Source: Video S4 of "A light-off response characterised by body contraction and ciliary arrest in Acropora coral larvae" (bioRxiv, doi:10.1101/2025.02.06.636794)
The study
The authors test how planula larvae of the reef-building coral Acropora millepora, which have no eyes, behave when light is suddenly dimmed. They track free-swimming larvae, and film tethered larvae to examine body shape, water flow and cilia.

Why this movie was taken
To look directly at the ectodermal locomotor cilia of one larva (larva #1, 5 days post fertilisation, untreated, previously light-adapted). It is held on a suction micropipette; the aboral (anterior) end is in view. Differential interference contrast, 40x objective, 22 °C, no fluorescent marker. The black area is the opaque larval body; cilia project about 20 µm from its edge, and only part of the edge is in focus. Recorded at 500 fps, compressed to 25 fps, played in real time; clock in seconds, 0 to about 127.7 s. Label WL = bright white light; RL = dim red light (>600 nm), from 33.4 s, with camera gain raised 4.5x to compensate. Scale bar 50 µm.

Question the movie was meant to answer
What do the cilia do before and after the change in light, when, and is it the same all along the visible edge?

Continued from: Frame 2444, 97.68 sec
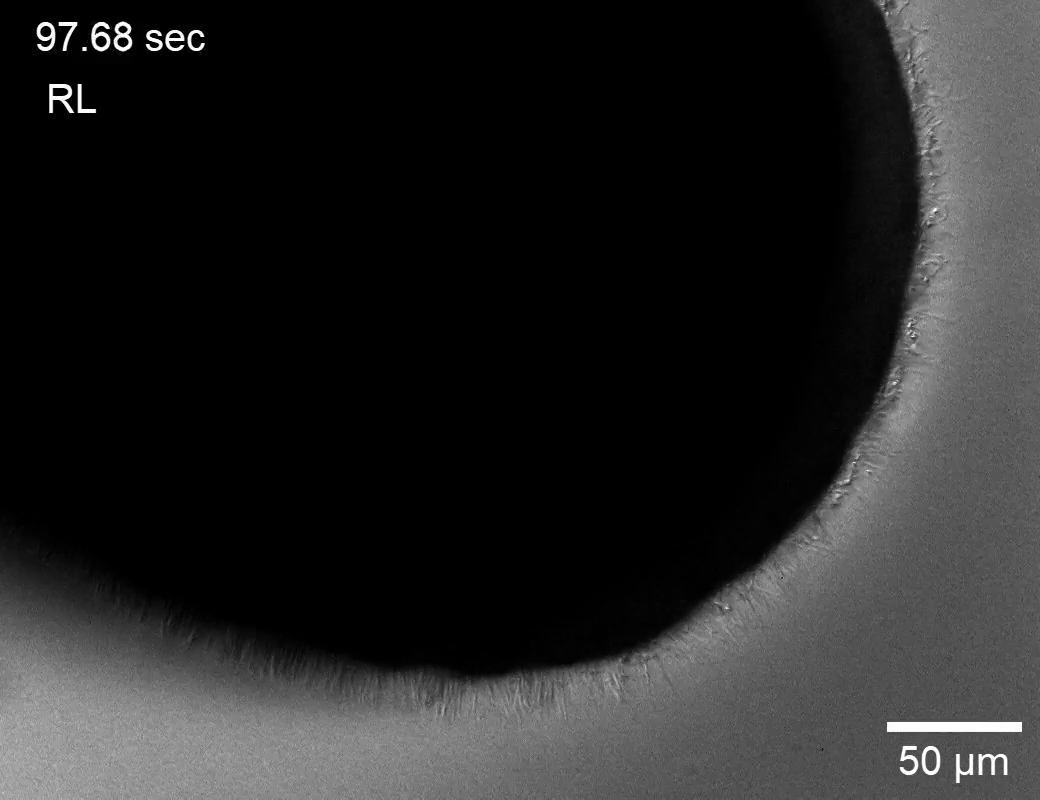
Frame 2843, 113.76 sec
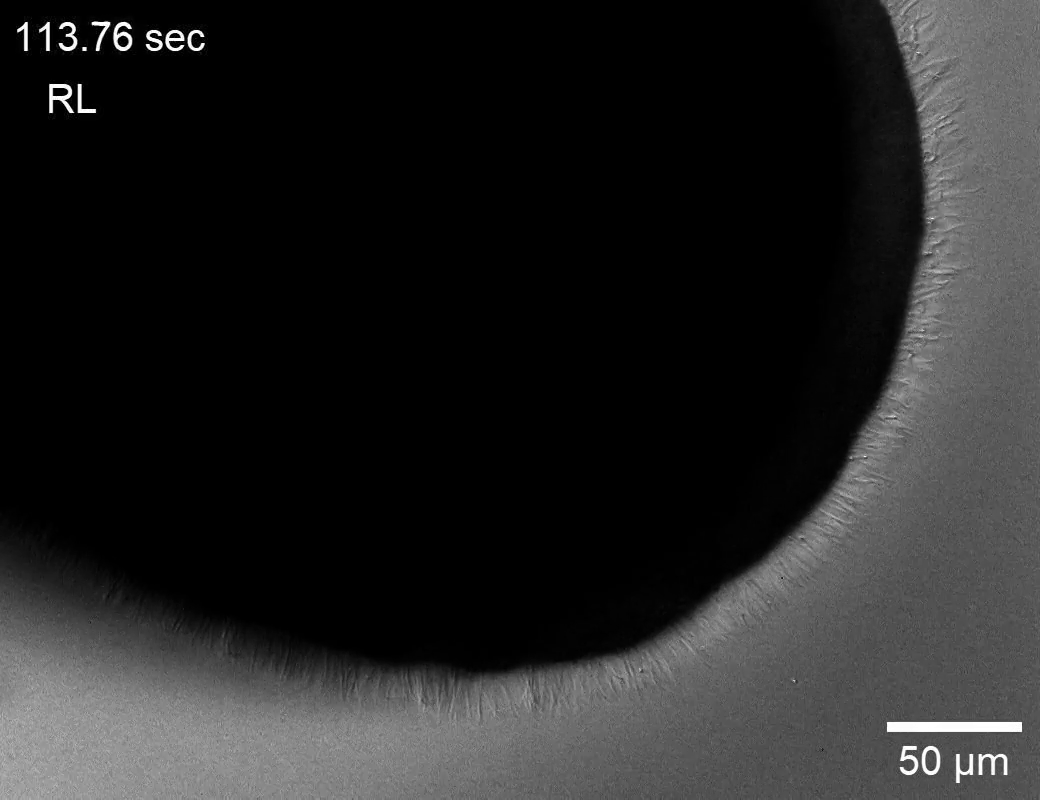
The ectoderm first beats more widely, then stops again, region by region, with no new light cue. From 97.7 to about 103 s bent cilia line the flank and upper curve, and lower-margin cilia, though mostly erect, no longer hold their positions well, so even that region is probably moving. The lower curve then becomes erect and still at about 103 to 105 s, together with the adjoining lower margin, and the upper curve by about 105 s. The lowest flank follows near 107.5 s and the rest of the flank at 108 to 108.5 s. Cilia then hold their positions along nearly all of the visible edge, most firmly on the curve; the flank's hold is weaker and already loosening by 112 to 113.8 s, though its cilia remain erect.

Arrest thus takes 3 to 4 s to reach from curve to flank, over a little more than 100 µm. That is slow for a nerve impulse but suits a spreading calcium or diffusible signal, or one rising signal that crosses a higher threshold later in flank cells. The same order, with the upper flank last, was seen on a shorter timescale after dimming. This episode is nearly as extensive as that first arrest, some 75 s after the switch. Recurrent inhibition in dim light now seems more likely than simple adaptation, though spontaneous pausing remains possible.

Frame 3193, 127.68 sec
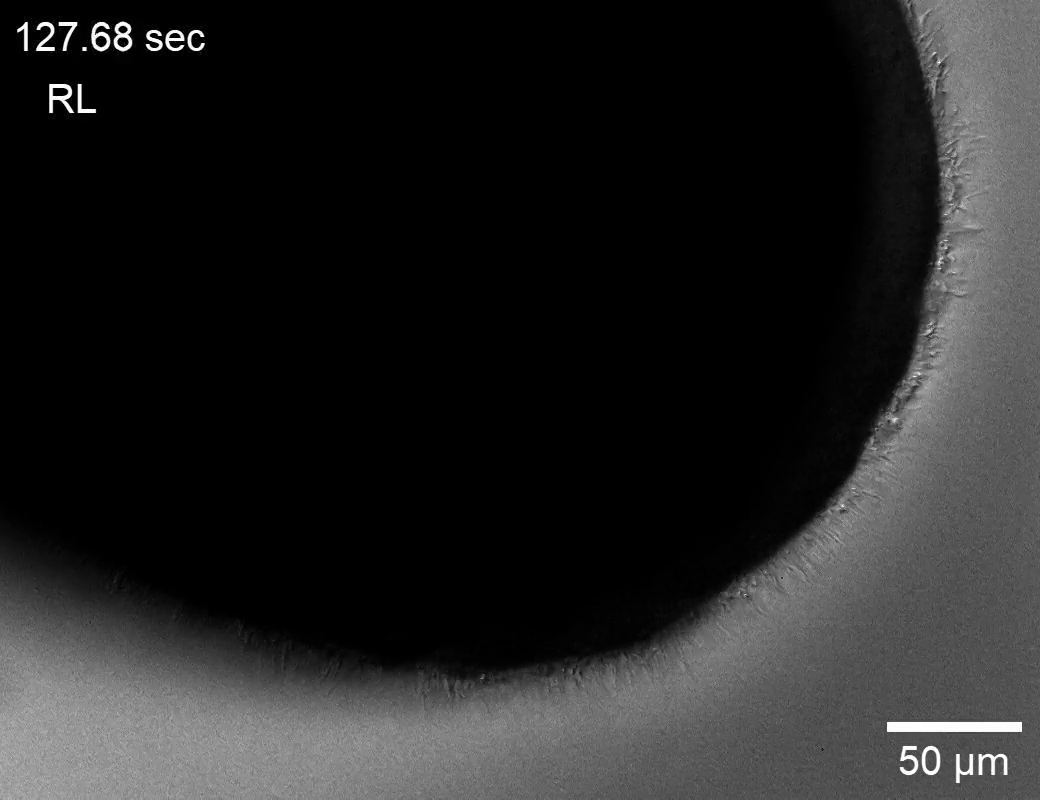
The latest widespread arrest ends patch by patch, with the light still dim. Flank cilia leave it first: they stop holding their positions by about 114 to 115 s, small bent groups are there at 115.9 s, and low, mixed postures by 118.3 s. The curve stays erect and largely still to about 120 s, then loosens, and bent groups spread over the lowest flank and upper curve from about 119 to 125 s. The lower margin begins to lose its hold from about 117 s and by 121 to 126 s shows little steadiness left. By 127.7 s it has shorter, uneven tufts with bent cilia, although slight body movement and softer focus contribute there. Beating has probably resumed along most of the visible edge.

The flank was last to stop and first to restart, as it had been after dimming, and most of it did not join the arrest at 88 s. A single signal travelling from the curve would more simply release the curve first. I now favour one shared, rising and falling inhibition, perhaps through calcium and cAMP, to which flank cilia are less sensitive. Dimming was thus followed, after about 4 s, by an arrest that was regionally uneven and reversible, with later recurrences. Whether those were light-driven or spontaneous remains open.

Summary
The planula's ectoderm is a ciliated swimming sheet: dynein bends each cilium, and neighbouring cilia probably beat in metachronal sequence. Without eyes, the larva must sense dimming through other photoreceptive cells or molecules and pass that signal to its cilia. Candidates are known: opsins from larvae of this species respond to blue light, and two of them raise cAMP in cultured cells [PMC9884665]. In a related Acropora, one opsin sits in scattered ectodermal cells concentrated at the aboral end [PMC3515558].

In white light (0 to about 33 s), cilia stood in mixed, changing postures, indicating active beating. A brief erect episode at 12–14 s involved cilia that were mostly still moving; another on the lower flank, at about 23.5–28 s, looked like a local slowing. After the switch to red light (33.4 s) beating continued for about 3.5 s. Between 37.0 and 38.4 s cilia became erect along the visible edge, curve first and upper flank last, and from 38 to 43 s they held their positions: an arrest. The flank and upper curve loosened from about 44 s and beat again from about 51.6 s, while the lower margin stayed largely still to about 60 s. Arrest then came and went: on the lower curve and margin at 78–82 s, from lowest flank to lower margin at 88–92.5 s, and nearly everywhere from 108 to about 113 s, after starting on the curve near 104–105 s. By 127.7 s most of the edge was probably beating.

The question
Before dimming, cilia beat along the whole visible edge, unevenly and with brief local slowing (0.00 to 33.12 s). About 4 s after dimming they stopped, in an erect posture, along almost the whole edge (37.0 to 43 s). The response was not uniform. The flank recovered first, from 44 to 52 s, and then beat through most of the recording, apart from the arrest near 108 to 113 s. The curve switched between beating and arrest. The lower margin stayed erect and mostly still, with lapses near 61–68, 72 and 97–104 s, and loosened after about 120 s. Views a quarter of a second apart show which cilia hold their positions, but cannot give beat frequency. A second larva in the study also stops with erect cilia, but tens of seconds after dimming. One larva without a constant-light control cannot show that the later episodes were caused by light.

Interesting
1. Widespread arrests recur in constant dim light, near 88 and 108 s. Inhibition may fluctuate around a threshold, or spontaneous pausing may become more frequent. I am fairly sure of the recurrence, but not its cause. Compare long full-rate recordings in constant white, constant red and after dimming, with calcium imaging.

2. The upper flank was last to stop and first to restart, both after dimming and in the episode from 104 s, and most of the flank did not join the arrest at 88 s. Flank cells may be less sensitive to a shared inhibitory signal; a slowly spreading signal or local pacemakers are alternatives. In Nematostella larvae, basal beating does not need neuronal input [PMC13499137], so responses within the ciliated cells themselves are also possible. Confidence is moderate, from one larva. Make kymographs along the edge in many larvae, then repeat with graded dimming and with blockers of neural transmission or gap junctions.

3. The body outline shifts slowly throughout: the flank moves outward by about 21 µm and the lower margin retreats by about 13 µm, while the curve between them hardly moves. This starts in white light and does not jump at dimming. Slippage or rotation on the pipette fits this pattern, but muscle activity may contribute, since another tethered larva in the study visibly shortens and rounds up within 25 to 40 s of dimming. I am sure of the shift, but not its cause. Film the whole tethered body with surface landmarks, with and without a muscle relaxant.

